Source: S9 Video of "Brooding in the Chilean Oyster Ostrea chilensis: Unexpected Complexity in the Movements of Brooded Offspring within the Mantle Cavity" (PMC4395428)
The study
Females of this oyster hold their young free inside the mantle cavity for about eight weeks. The authors use an endoscope to film inside live brooding and non-brooding adults and ask how food and offspring of different stages are handled by the gills, food grooves and labial palps.

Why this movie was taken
It is the close view of late-stage offspring (veligers; in the study, 6-7 weeks of incubation, mean shell size 432 µm) at the mother's labial palps, the paired organs near the mouth that sort particles before ingestion. A 2.5 mm endoscope tip was inserted through a hole cut in the shell, with xenon cold light; oysters were in seawater at 17-18 °C with Isochrysis microalgae. Natural colour, no stain or fluorescent marker. Single round endoscope field on black; the opening text names only veligers and female palps, without arrows. Red plastic particles were used in the study; whether in this clip is not stated. No clock or scale bar; frame interval not given, and many frames are repeats.

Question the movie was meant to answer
What do veligers do when they are at the mother's palps, and do the palps act on them?

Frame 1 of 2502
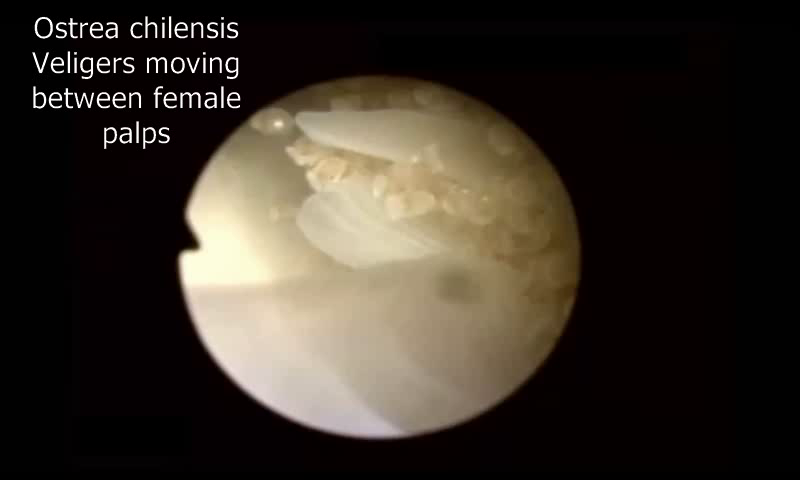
A brooding female is holding shelled veligers free in her mantle cavity, and here a dense group of them lies at her labial palps, the organs that normally handle food just before the mouth. In bivalves generally, gill cilia carry captured particles along food grooves to the palps, whose ridged, ciliated inner faces pass material to the mouth or reject it in mucus as pseudofaeces. Late veligers are animals rather than passive particles: each has a shell of roughly 0.4 mm and a velum, a ciliated lobe that can swim and collect algae. The movie therefore asks whether the offspring travel under their own power, are carried by palp cilia and muscle, or both.

At the start, two pale, soft flaps, most likely palp lamellae, stand apart with their free tips rounded. The lower one shows faint lengthwise folds, which could be palp ridges or simple creases. Many rounded, translucent veligers crowd the gap between them and continue deeper into the cavity, while one sits just off the upper tip. The gap is thus open and occupied, but a single frame cannot show which way anything moves, and neither beating vela nor cilia can be resolved. The crowding could reflect active gathering, maternal currents or confinement by the tissue.

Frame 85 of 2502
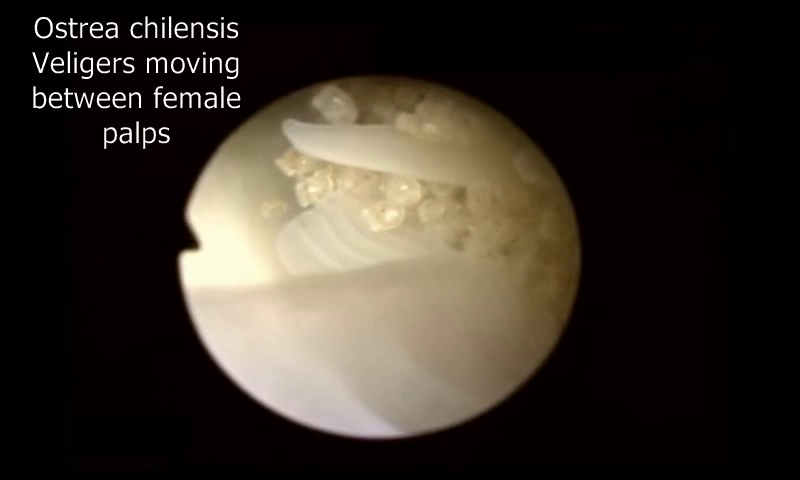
The veligers are moving differently on the two sides of the upper palp. Along its outer face, one veliger glides steadily toward the free tip, while the one that began beside the tip continues past it and disappears from view. Sharing a direction fits a common water current or ciliary stream, but swimming is also possible because beating vela cannot be resolved.

Between the palps, the veligers nearest the tips keep almost the same place relative to the tissue, as if lodged or held, perhaps by mucus. Their deeper neighbours turn and change places, and near the end some shift farther inward, without a consistent stream over the whole interval.

The palps themselves shift and tilt slightly, which could be muscular movement or a change in viewpoint. The lower one now shows regular parallel folds, making palp ridges more likely than simple creases. Nothing yet shows the palps ingesting or expelling a veliger.

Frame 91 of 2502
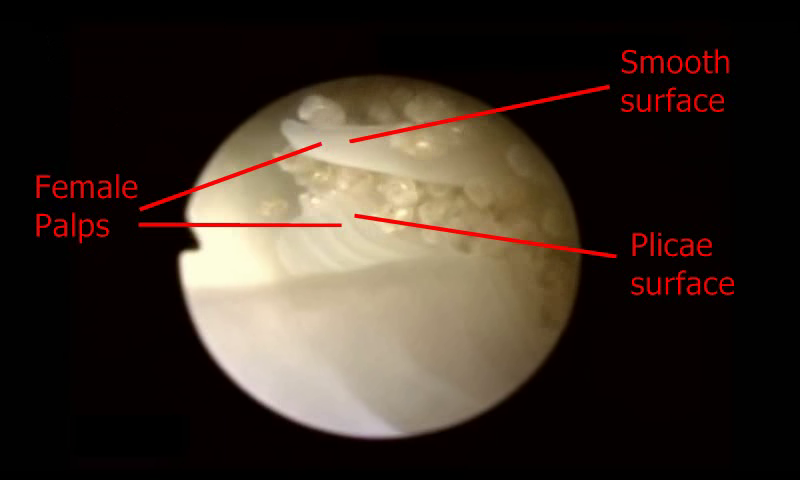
The labels now settle the anatomy: both flaps are the mother's palps, the folds on the lower one are plicae, and the upper one shows us its smooth face. The veligers in the gap are therefore lying against at least one plicate surface, the face that in bivalves generally sorts food with ciliated ridges, while those beyond the upper palp are on its non-sorting side. A veliger of about 0.4 mm is far larger than an *Isochrysis* cell of a few micrometres, so it probably rests across ridges rather than being sorted between them like algae.

Over this short interval, the veliger on the smooth face edges a little farther toward the free tip, continuing its earlier course. Those between the palps make only small shifts and turns, and the lone one outside the gap hardly moves. The palps show no clear closing or pushing stroke, so palp action on the veligers remains undemonstrated.

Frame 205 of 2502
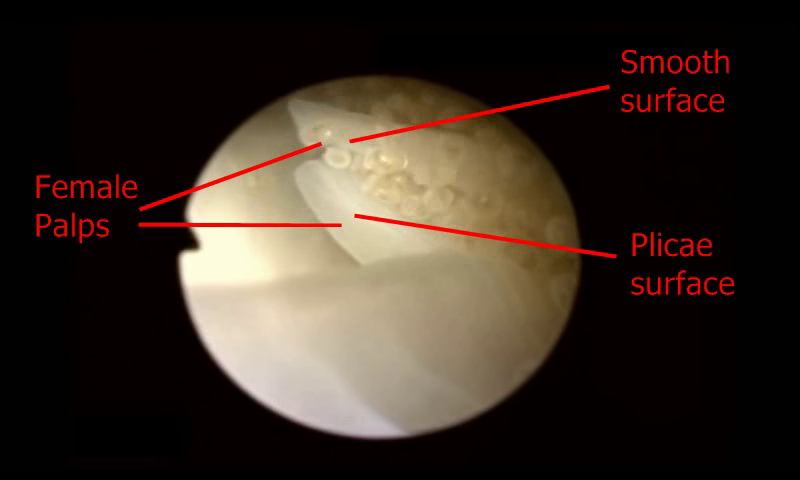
The mother's palps now move, in what is probably a muscular change of posture. The lower palp rolls and lifts until its plicae turn out of view and a smooth-looking face and rounded edge remain, while the upper palp tilts and broadens. The tissue beneath stays almost still, so a shift of the endoscope is unlikely to explain this. The gap at the tips narrows, but nothing shows the palps squeezing or swallowing a veliger.

At the same time veligers cross the upper palp's smooth face. One near its tip appears to pass over the edge and stop between the two tips, where it stays to the end. A second reaches the same edge farther in, and a third then heads for the tip. This shared route suits a current or ciliary transport, though swimming remains possible. The earlier tip cluster is gone from view, so it was not firmly lodged, unless the moving palps merely hid it.

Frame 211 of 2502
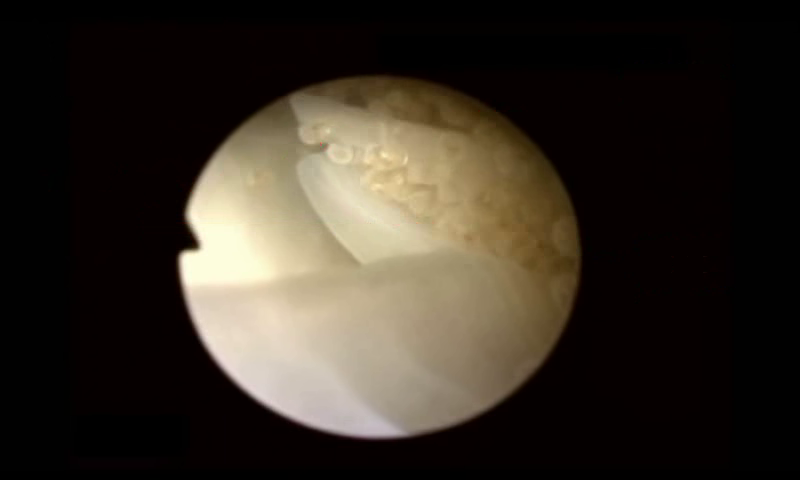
The veliger crossing the upper palp's smooth face has now reached the free tip and sits at its very margin, its shell outline slightly overhanging the edge. It continues the course taken by earlier veligers, which strengthens the case for a repeated route over this face. A ciliary or water current remains the simplest guess, though swimming could do the same. A second rounded outline beside it may be another veliger or part of the same animal, such as an extended velum.

The veliger lodged between the two tips barely moves, so the narrow gap, contact with its neighbours or mucus may be holding it there. Behind it, members of the cluster turn and shift slightly without a shared direction. The lower palp again shows faint lines along the side facing the veligers, so its plicate face may be partly returning to view. Neither palp makes a clear stroke against the offspring.

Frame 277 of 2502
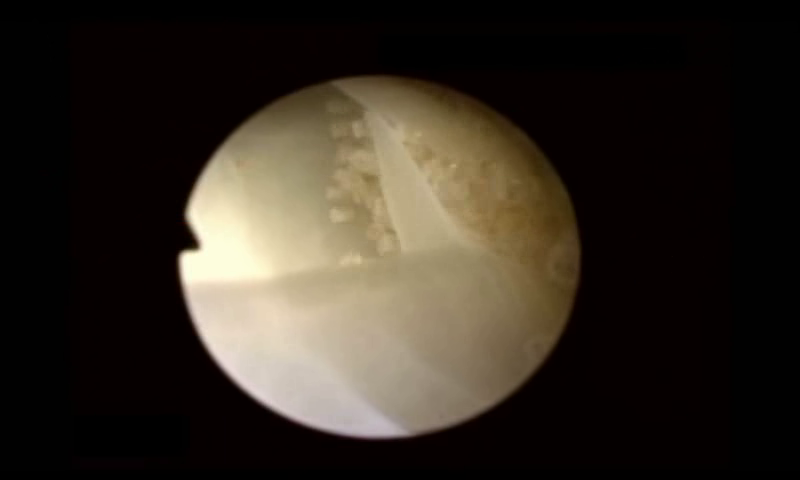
The mother's lower palp swings inward toward the upper one, slowly at first and then quickly, turning until it stands as a narrow blade. Because the tissue at its base hardly shifts, muscle contraction within the palp is the likely cause, rather than endoscope movement. Its tip closes against or tucks behind the upper palp, shutting the opening between them.

This exposes a crowd of veligers on the outer side of the lower palp. Most occupy space the palp had just covered, so they were probably already behind it. A few had appeared beyond its outer edge before the fast swing, so some may also be arriving by current or swimming.

At the tips, a veliger that had been at the opening ends up outside as the gap closes, while many remain inside. The palp may have displaced it, but contact alone does not prove a push. Offspring thus occupy both sides of this palp, and none is seen being ingested.

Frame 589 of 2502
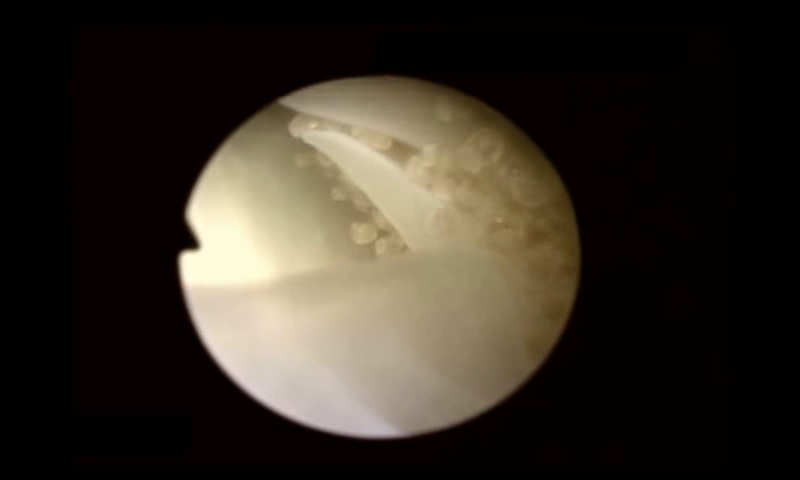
The mother's two palps part and then come back together, while veligers stay crowded on both sides of the lower one. The upper palp soon withdraws from view, and the lower palp stands alone as a blunt blade with veligers beside and beyond its tip, so the earlier closure was temporary. The lower palp then leans slowly outward, and late in the interval it bends over quickly as the upper palp returns above it. The tissue at its base remains still, again favouring palp muscle over endoscope movement.

The outer crowd becomes denser, then thins, beginning before the fast bend. Veligers therefore probably move in and out by swimming or current, although the leaning palp may later hide some. Their positions keep changing, which argues against a firm mucus mass.

At the end, a few veligers lie in the narrow slit between the palps and one sits at the lower palp's tip. The palps may confine or nudge them, but no directed transport or ingestion is visible.

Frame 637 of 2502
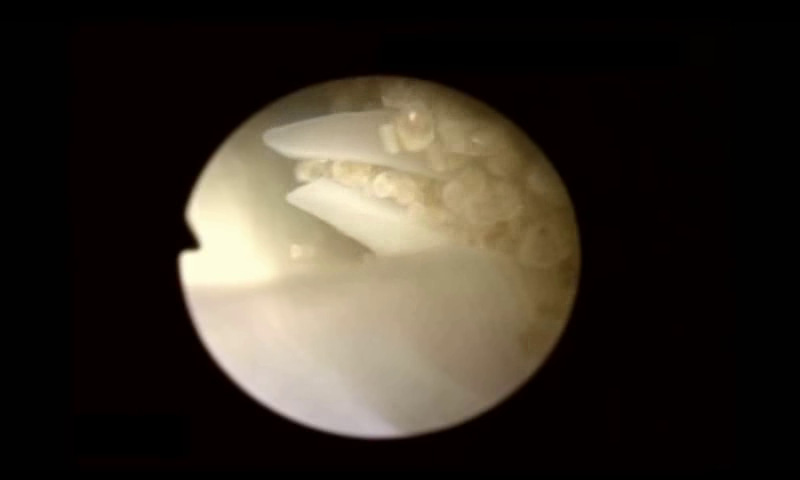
The mother lowers both palps together, and the lower one bends outward toward the still tissue at its base, continuing its earlier lean. It travels farther than the upper palp, so the slit between their tips widens. With the base steady, contraction or relaxation of palp muscle remains the likely cause.

As the slit opens, a packed row of veligers becomes visible along it. The row descends with the palps, and some members appear to edge toward the tips. The palps are therefore probably carrying the offspring between them, perhaps with added swimming or a ciliary stream. The veligers stay together without the slit closing tightly, so contact or mucus could be holding them. Another veliger on the upper palp's outer face also largely shifts with it.

The group outside the lower palp drops out of view, mostly as the palp comes down over its position, so it may be hidden rather than dispersed. One veliger remains near the base tissue, almost stationary. No ingestion is visible.

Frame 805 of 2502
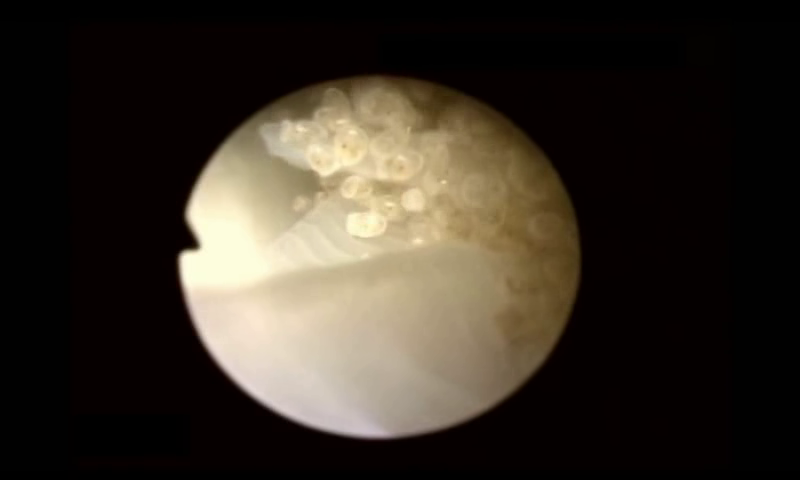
The mother's lower palp rolls open, mostly early in the interval, until its plicate face is spread toward us. Later the upper palp lifts away and the gap widens. Since the base tissue stays still, palp muscle again best explains both movements.

On the upper palp's smooth face, more veligers arrive and advance. While that palp is almost still, one of them crosses its margin and joins the row in the slit, repeating the earlier route from the smooth face into the gap. No palp stroke carries it, so cilia, a current or swimming must. Others bunch near the tip and rise with the palp; contact or mucus could keep them there. Small dark spots within several shells may be eyespots, which would suit late veligers.

As the palps part, the packed row breaks up. Those near the tips disappear from the line, while deeper ones become scattered, some lying over or in front of the plicae. Confinement between the palps therefore probably kept the row together more than a firm mucus string did, although a few veligers may simply be hidden. None is visibly carried along the ridges, and no ingestion is visible.

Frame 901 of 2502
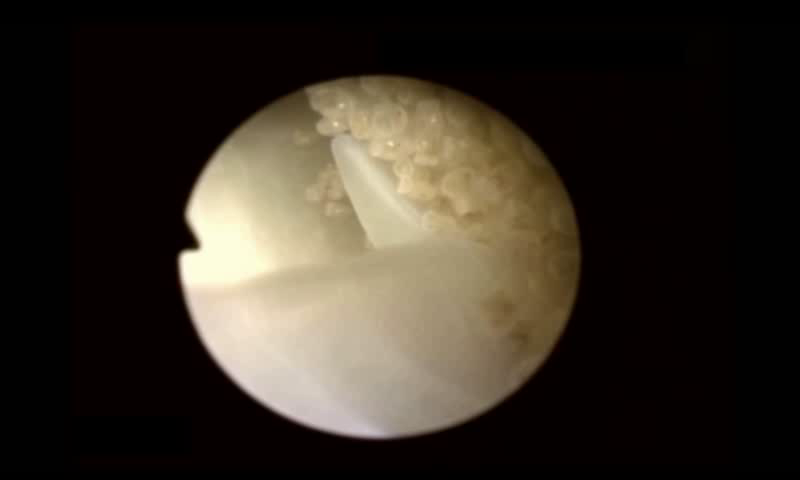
The mother's lower palp rises from its spread posture and swings inward against the veliger crowd, repeating the earlier blade-like closure. It stays open at first, then lifts quickly, turning its plicate face out of view toward the offspring and finally standing edge-on. The base tissue again stays still, so palp muscle is the likely driver. The upper palp keeps rising with veligers bunched at its tip and then leaves view or is hidden by them.

Before the fast swing, several veligers over the plicae shift toward the palp's base and inner side. As it lifts, the ridges are largely clear, and the veligers line its inward edge. Swimming, a current or cilia may have begun this displacement, with the palp then crowding them inward. It now resembles a movable partition more than a sorting surface for these large offspring.

A small group appears on its outer side as the blade narrows, probably uncovered rather than newly arrived, so the separation is incomplete. No veliger is seen being ingested.

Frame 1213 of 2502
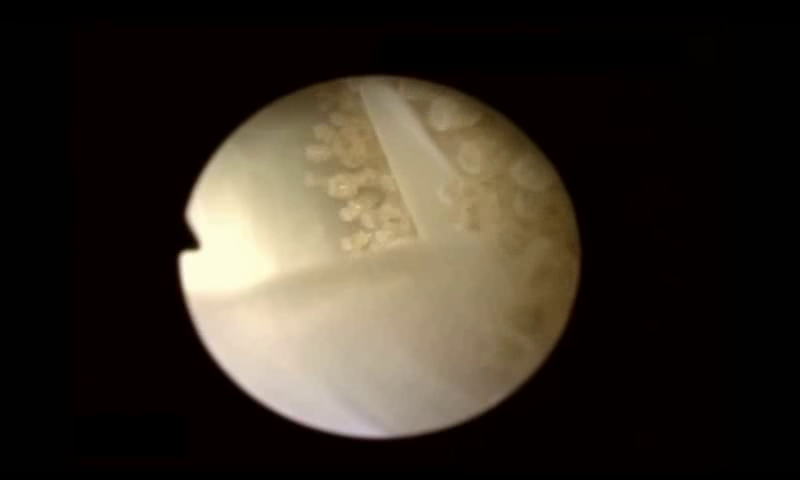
The mother's lower palp opens once more, then closes farther inward than before. It briefly spreads its plicate face over the outer group of veligers, with the plicae largely bare, then rolls edge-on and extends into a long, narrow blade. The tissue below shifts far less than the palp, so palp muscle is again the likely driver. The palp holds this posture for the rest of the interval.

As the blade begins to turn, a pair of veligers comes out beside the base of its outer edge and moves away into open water, against the palp's inward movement. Swimming or a local current must therefore carry some offspring here. Dozens more then appear on this outer side. Many occupy space the palp had just covered, so uncovering probably explains much of this, with some arrival added. The inner crowd becomes looser, but no stream of veligers is seen crossing the tip to link the two changes.

Once the palp is nearly still, the outer veligers spread slightly apart and rearrange without a palp stroke, so firm mucus binding is unlikely. None is seen being ingested.

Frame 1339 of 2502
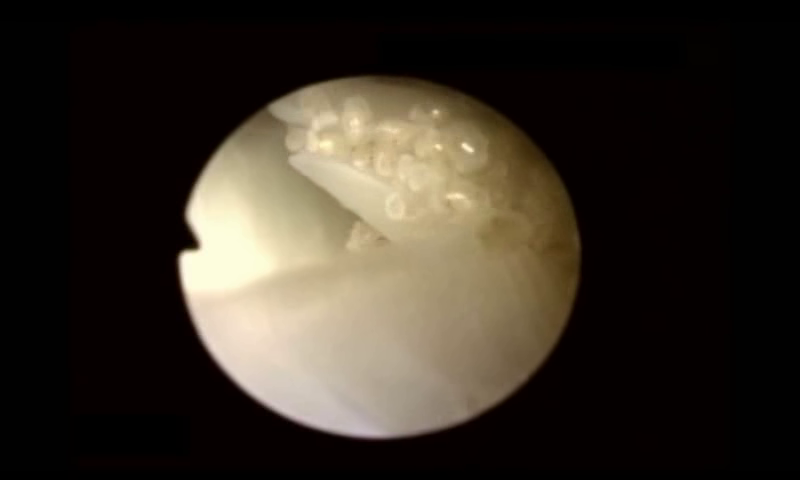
The mother's lower palp now leans outward, slowly through most of the interval and faster at the end, while veligers follow on its inner side. The base tissue stays still, so palp muscle remains the likely driver. The inner veligers come to fill the space the palp leaves, gathering along its inner face and out to its tip. They may be drawn by water entering that space, be swimming, or be pushed by a deeper crowd; beating vela are not resolved.

Late on, the upper palp's tip reappears, and veligers pack the opening between the two tips.

Meanwhile, the outer group dwindles from dozens to a small clump in the angle at the palp's base. The thinning begins before much leaning, one veliger slides away along the base tissue, and some vacated water remains uncovered. Real departure by swimming or current is therefore likely, although the palp probably hides others. Neither transfer across the tip nor ingestion is visible.

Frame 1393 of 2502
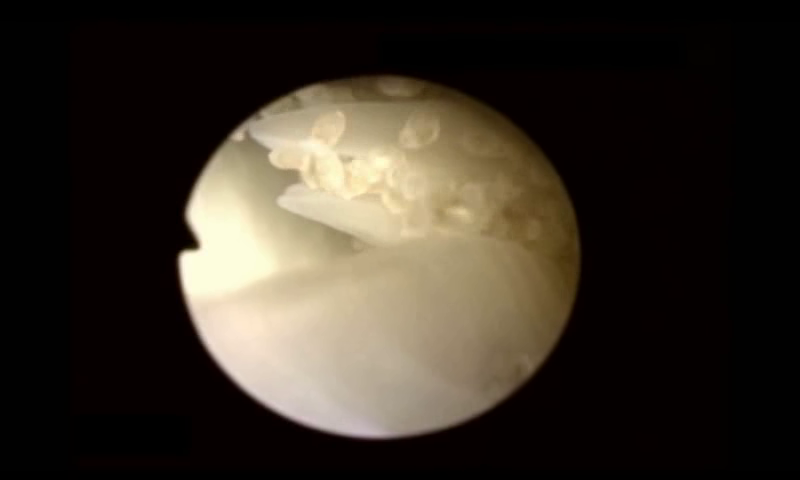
The mother's two palps now swing outward together, holding veligers between them much as they did in the earlier joint lowering. The lower palp bends further toward the still base tissue in small steps, and the upper palp follows, moving fastest near the end. Palp muscle remains the likely driver.

The opening between the tips does not narrow, so this is not a squeeze. The veligers nearest it nevertheless travel with the palps, and one protrudes from the opening without leaving. Contact, neighbours or mucus could hold them there. Deeper veligers turn and change places, and the loose crowd becomes a more compact row as the upper palp descends, so the palps probably confine them.

The upper palp's smooth face comes back into view with two veligers over it and others beyond its far edge, some probably just revealed. Outside the lower palp, the clump shrinks to about one veliger, through departure or covering. No ingestion is visible.

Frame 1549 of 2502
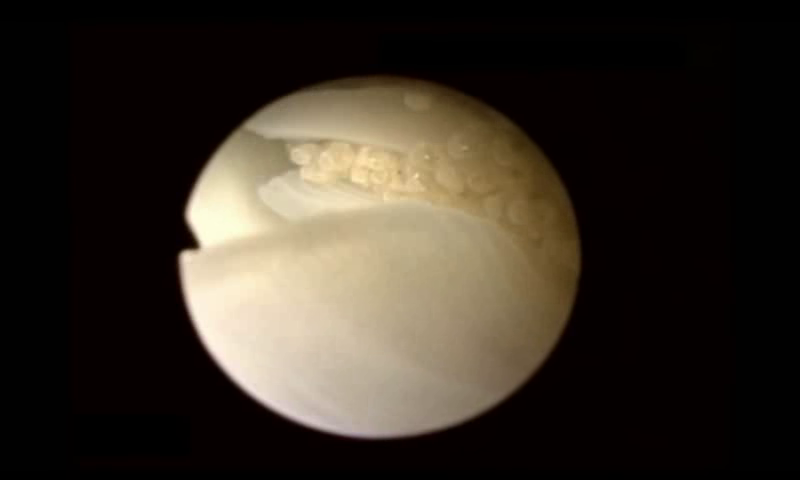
The mother completes the joint lowering early on, then her lower palp rolls open, turning its edge-on blade into a spread, plicate face. The upper palp lifts only a little, and the base tissue creeps up by less than a veliger's width, so palp muscle remains the likely cause of the roll.

Three veligers pass in turn from the upper palp's smooth face over its margin and into the row between the palps. The last does so while the upper palp is nearly still, so cilia, a current or swimming rather than a stroke probably moves it. In another bivalve, *Laternula elliptica*, cilia on the smooth outer palp face carry particles onto the folded face (PMC9745791), which makes ciliary delivery a reasonable guess here.

The row stays compact as the plicae open beneath it, although individuals turn and change places. The ridges nearest the tip stay mostly bare, so tight confinement is not essential. The protruding veliger draws back slightly, with no sign of ingestion.

At the very end palps, base tissue and veligers all change place within a few frames. This is an endoscope shift or missing footage rather than a palp stroke.

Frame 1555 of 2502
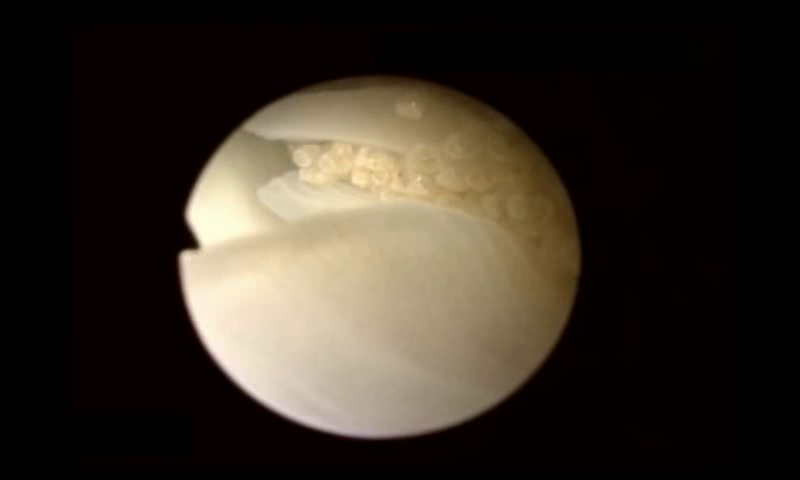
A single veliger advances over the upper palp's smooth face, moving obliquely toward the free tip and the edge facing the slit, while the palps and base tissue stay almost still. This veliger is therefore not being carried by a palp stroke. Its course broadly repeats the earlier route, so a ciliary or water current over this face remains the simplest guess, though swimming would look the same. Its outline also becomes more compact, probably because it turns as it travels, although a change in focus could contribute.

Between the palps, the compact row of veligers keeps its place above the exposed plicae, with only slight shifts among its members and some deeper neighbours. The row holds while the slit is open and the palps are at rest, which again suggests that contact, mucus or crowding is enough to keep it there. No veliger is seen moving along the ridges or being ingested.

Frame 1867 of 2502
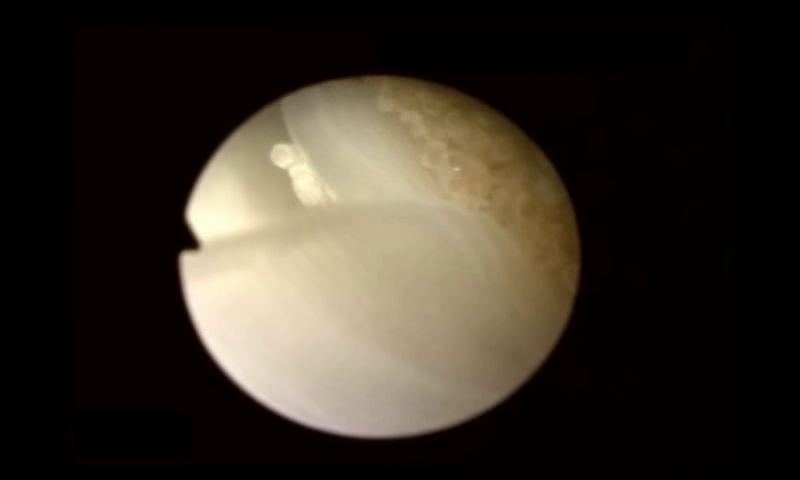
The mother's lower palp rises and swings inward again, and the veliger crowd retreats ahead of it, much as in the earlier closure. Before this, two more veligers cross the upper palp's smooth face and enter the row, which loosens and draws back slightly before the main swing. The upper palp then lifts out of view, and the lower one spreads tall with bare plicae before turning until they fade. The base tissue stays nearly still, so palp muscle is the likely driver. The palp probably herds these large offspring as a movable wall, helped by currents or swimming.

Single veligers behave differently. One emerges from behind the base tissue, passes in front of the plicae into open water beyond the tips, then turns back to the base and disappears. Such a loop, unlike the palp's steady rise, shows free movement, by swimming or in an eddy. Another emerges at the same place and moves obliquely across the plicate face to join the crowd; whether it touches the ridges cannot be seen.

Finally a small chain emerges, one body after another, from behind the base tissue along the palp's outer edge. Mucus could link its members, but none is resolved. No ingestion is visible.

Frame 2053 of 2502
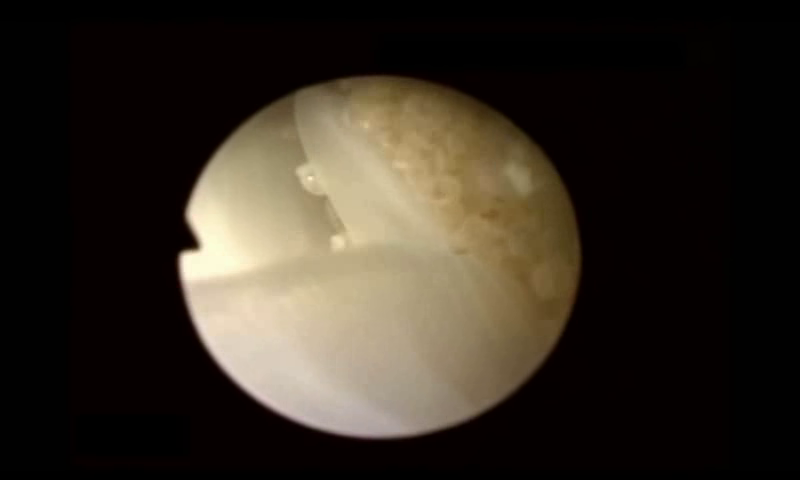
Offspring now climb the outer edge of the mother's lower palp, the clearest directed movement along a palp so far. The small chain of veligers leaves the palp base, travels about three shell widths toward the tip while keeping together, and passes out of view. A smaller pale body, probably another veliger, leaves the base behind it, keeps a nearly constant distance from it, then climbs a similar way before stalling. A third appears at the base.

Meanwhile the palp continues to swing inward by more than a shell width, and its tip lies out of view. Lengthening of the palp could therefore contribute, but bodies leaving the base in turn, then following in step along the edge, fit a ciliary tract better. Loose swimmers would less readily keep the chain intact and hugging the edge. Mucus probably binds it, and faint material trailing the second body fits that, though mucus is not resolved. In *Laternula elliptica*, a bivalve with similar folded palps, a rejection ciliary tract runs along the palp's free margin (PMC9745791), so this may be a rejection route.

The inner crowd only rearranges. Late on, palp and base tissue descend together, suggesting whole-tissue or endoscope movement.

